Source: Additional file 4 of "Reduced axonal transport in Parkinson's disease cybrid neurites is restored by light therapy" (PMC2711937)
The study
The authors fuse platelets from PD patients or disease-free controls (CNT) with human SH-SY5Y neuroblastoma cells lacking mitochondrial DNA, differentiate these cybrids into neuron-like cells, and film mitochondria in their processes with or without low level light therapy (LLLT).

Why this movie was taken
It is the light-treated control example, paired with an untreated process of the same line, CNT68 (passage 24, 12 days in 6 nM staurosporine). The dish received 810 nm laser light (50 mW/cm² in the methods) once for 40 s; filming was 90 min later. Mitochondria are labelled with MitoTracker CMXRos, shown as white on black. Single panel, one process, widefield fluorescence at 37°C. Standard recordings took one image every 3 s for 2 min; this file has only 8 frames, so its exact span and frame interval are unsure. No clock or scale bar is printed, and the direction of the cell body is not stated.

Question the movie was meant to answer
How do labelled mitochondria behave along a control process after light treatment, and does this differ from an untreated control process?

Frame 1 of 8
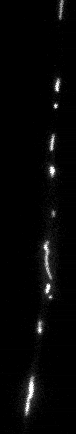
This control cybrid's neuron-like process holds its mitochondria in single file, as expected in a neurite too thin for a network. The frame catches about ten separate organelles: short rods, small dots, a long, slightly bent tubule and a bright elongated one at one end of the field. Unlabelled stretches separate most of them, while two small ones sit close to the tubule's tip and could be neighbours or products of an earlier division.

In neurons generally, kinesin-1 and dynein, linked through Miro and TRAK adaptors, carry mitochondria along microtubules in runs broken by pauses, while many others stay docked where ATP and calcium buffering are needed. Here the mitochondrial DNA comes from a disease-free donor's platelets and the nucleus from SH-SY5Y. Near-infrared light is proposed to act on cytochrome c oxidase, so the experiment asks whether one exposure, 90 minutes earlier, alters transport.

CMXRos enters mitochondria according to membrane potential, so these organelles were probably polarised when loaded. The dye is then partly retained, and brightness also depends on thickness and focus, so dimmer ones need not be depolarised. A single frame cannot separate moving from docked mitochondria, and without the cell body's location, any later movement cannot be called anterograde or retrograde.

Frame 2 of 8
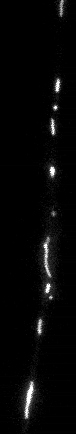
One mitochondrion is being transported while most of its neighbours stay docked. The short rod in the upper half of the process has moved about one body length toward the small round mitochondrion beyond it, away from the bright elongated one. Its length is nearly unchanged and the organelles on either side barely moved, so this is movement of one organelle rather than drift of the neurite or dish. A microtubule motor, kinesin-1 or dynein, is probably pulling it; without the cell body's position, either is possible.

The long tubule shifts slightly the same way, its leading end reaching further, while the two small mitochondria at its other end stay put. They therefore behave as separate organelles, although this does not exclude an earlier division. The bright elongated mitochondrion creeps the opposite way, so the process probably supports traffic in both directions, though these smaller shifts need confirmation. One interval cannot show whether light contributed.

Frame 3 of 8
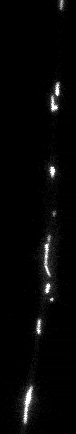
The transported mitochondrion keeps running in the same direction, covering roughly one and a half body lengths, more than in the previous interval. The docked round mitochondrion does not block it: the rod has drawn alongside, its trailing end level with the round one, which has stayed in place. The side-by-side arrangement suggests that the neurite has room for a moving organelle to pass an anchored one, probably on a separate microtubule. Their signals touch, and the rod's front reaches the tail of the next rod, but overlap in widefield cannot be called fusion; later separation would argue against it.

That next rod has edged toward the incoming one, while the mitochondrion at the far edge moves out of view the other way. The bright elongated mitochondrion again creeps opposite to the runner, strengthening the case for traffic in both directions, at very different speeds. The long tubule barely advances, so its earlier shift does not yet look like a sustained run.

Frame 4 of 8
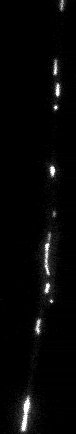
The moving mitochondrion has separated from the round one, which remains as a distinct dot where it was docked, so their contact in the last frame was most likely passing traffic rather than lasting fusion; a brief fusion followed by separation would need a matrix marker to exclude. The runner has most likely also overtaken the next rod. One rod of the runner's length and slender shape now lies beyond, while a shorter, thicker one sits almost exactly where the next rod was. That would be a run of about two body lengths, its longest step yet, probably along a separate microtubule past anchored organelles. If instead the next rod left and the runner took its place, two mitochondria moved; the frame interval cannot rule this out.

The bright elongated mitochondrion continues the opposite way, both its ends advancing by about half the runner's length, which makes slow directed transport more convincing than jitter. Its total light also rises by about a sixth, most clearly in the half facing the end of the field, while docked neighbours stay as bright as before. A second mitochondrion may have entered the field and drawn alongside it; a change of focus is the alternative, because the two cannot be resolved here. The long tubule makes only a slight shift, and most other mitochondria stay docked. The one at the far edge has not continued its apparent exit.

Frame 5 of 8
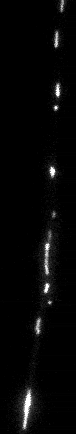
The running mitochondrion continues its long transit, covering about 1.7 body lengths in the same direction with its slender shape intact, and is now closing on the mitochondrion at the far edge. The shorter, thicker mitochondrion behind it has not moved, nor has the round one. This favours overtaking: an organelle that keeps running fits the original runner better than a runner that stopped exactly where its neighbour had been. Such persistence is what a processive motor, kinesin-1 or dynein, would produce, though any pauses shorter than the frame interval would be missed.

The bright elongated mitochondrion no longer creeps opposite to the runner. Its near end now extends toward the other organelles while its far end pulls back slightly, so it has partly reversed, with some lengthening. The light it gained in the last interval is still there but now lies mainly in its near half. That fits a second mitochondrion sliding along it in the runner's direction, although the two are not resolved and a change in thickness or focus could look similar. The opposite creep lasted only three intervals, too short to establish sustained two-way traffic. The long tubule straightens slightly, and most other mitochondria remain docked.

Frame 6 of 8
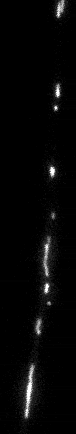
A second mobile mitochondrion is most likely sliding out from beside the bright elongated one, in the runner's direction. The leading end of the combined outline has advanced about one and a half runner lengths, roughly twice as far as the trailing end, and its slim, dim front is no brighter than a single rod. The total light has hardly changed since frame 4, so nothing new has been added; overlapping material is being spread out along the neurite. The trailing end has moved too, by about two thirds of a runner length, so the elongated mitochondrion has itself reversed after its short opposite creep. What links the two movements is a guess: the passing rod may drag its larger neighbour, or motors of the same polarity may now drive both. One organelle stretched by motors pulling near its front could look similar, and this frame alone cannot exclude it.

The runner covers nearly two more body lengths and now appears beside the far-edge mitochondrion, as two parallel strands, resembling its earlier passage past the round one. Most mitochondria between stay docked, so the neurite itself has not drifted. The long tubule bends more and its leading tip retracts slightly, without net transport.

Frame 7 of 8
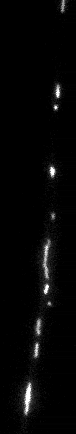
The second mobile mitochondrion has now cleared the bright elongated one. A short rod, the same length as the original runner, has advanced a little over one body length in the runner's direction and stopped just short of the next docked mitochondrion, leaving a clear gap behind it with no visible bridge. The brighter remainder stays near its old rear position. Its brightness is within about a tenth of what the elongated mitochondrion had before its light rose in frame 4, so the rod accounts for the added light. This favours a mobile rod that came alongside, slid past and left over fission of one organelle, which should have left the parent well below its starting brightness. Fission, perhaps by Drp1, stays possible because the remainder is somewhat shorter than before, saturation limits the comparison, and a constriction could fall between frames.

At the far edge, only one of the two parallel strands remains, in about its former place, so the other, probably the runner, has left the field. The two lay side by side and did not stay joined. The tubule shifts back slightly, and the other mitochondria remain docked.

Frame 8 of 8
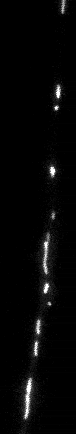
The bright elongated mitochondrion keeps changing shape after the short rod left it. It is now about a quarter longer and thinner, with both ends advancing outward, and this returns it to about the length it had in frame 1. Outward movement at both ends is better read as a change of shape than as transport; one organelle relaxing or tilting back into focus, one pulled from both ends, or a remaining overlap sliding apart would all fit. A slight waist lies partway along, but no gap has opened, so this is not division, and a similar narrowing was already present in frame 1. The return to its starting length and brightness, with the rod now a separate organelle, further favours passage over fission.

The released rod has almost stopped, about a third of its length short of its docked neighbour. In zebrafish axons, moving mitochondria pause more often near a stationary one (PMC6579510); a similar roadblock may act here, though one interval cannot show it. The long tubule slides modestly in the runner's direction, with a dimmer, slightly offset leading tip, but has made little net progress overall. Most others remain docked.

Across the movie, one mitochondrion made a sustained run and a second probably a shorter one, while most stayed anchored. Whether light contributed needs the untreated process and many more recordings.

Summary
Most mitochondria in this control neurite stay docked, while a few move along it, probably on microtubules. Only frame numbers are reliable times: at 3 s per frame the eight frames would span about 21 s.

One rod moved in every interval from frame 1 to frame 6, in steps of one to roughly two body lengths, about eight in all. It drew level with a docked round mitochondrion (frame 3), separated from it (frame 4) and most likely overtook the next rod. It lay beside the far-edge mitochondrion in frame 6 and had probably left the field by frame 7. Such persistence suggests a processive motor, kinesin-1 or dynein, but its anterograde or retrograde direction is unknown.

A second rod probably travelled the same way. The bright elongated mitochondrion crept opposite to the runner (frames 1–4), then gained about a sixth more light (frame 4). The added light moved along it (frame 5) and emerged at its front (frame 6); by frame 7 a separate rod stood just short of a docked neighbour, where it stayed in frame 8. The elongated mitochondrion itself moved back during frames 4–6. The long tubule bent and shifted with little net progress.

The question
The movie answers the question partly. It shows how mitochondria behave in one light-treated control process: one long run in a single direction (frames 1–6), a probable shorter run the same way (clear in frames 5–7, perhaps from frame 4), small shifts, and a docked majority in place throughout. Transport is therefore active 90 minutes after light.

The paired untreated process of the same line also carries traffic: two rods run one way past docked mitochondria, and a dimmer one travels more slowly the other way. Runs past docked mitochondria therefore do not require light. The largest steps here are longer than the clearest ones there, but one process of each kind, with uncertain frame timing, cannot show a light effect. Missing scale prevents a velocity, and the unknown cell body position prevents assigning direction. Many matched recordings, sham-treated and light-treated, are needed.

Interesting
1. A short rod separates from the bright mitochondrion (frames 6–8). The light there rose in frame 4, before the separation, and the remainder ends about as long and bright as the original, so the rod probably entered the field and slid past. I favour this fairly strongly over fission, although saturation and focus limit the comparison. In the light-treated PD process a rod also leaves the side of a long mitochondrion without shortening it. Faster super-resolution imaging, matrix photoactivation and Drp1 inhibition would separate the two.

2. The runner passes docked mitochondria without staying joined or stopping for long (frames 3–4, perhaps 6–7), whereas the second rod halts before one (frames 7–8). In zebrafish axons, stationary mitochondria raise the chance that a moving one pauses (PMC6579510). Moving and anchored organelles may use separate microtubules, or differ in adaptors or in syntaphilin, which can stall both motors in vitro (PMC10011603). Passing the round one is fairly certain; the mechanism is a guess, and brief fusion is not excluded. Dual imaging of microtubules and syntaphilin, with photoactivated single mitochondria, would test it.

3. The smallest dot beside the tubule drifts away from its neighbour, opposite to the runner, by about 0.4 of a runner length (frames 1–6, then almost still), while the neighbour stays in place. This could be slow transport or loose tethering. The drift is fairly certain, its cause is not. Longer tracking against a fixed neurite marker, with microtubule depolymerisation or dynein inhibition, would test it.

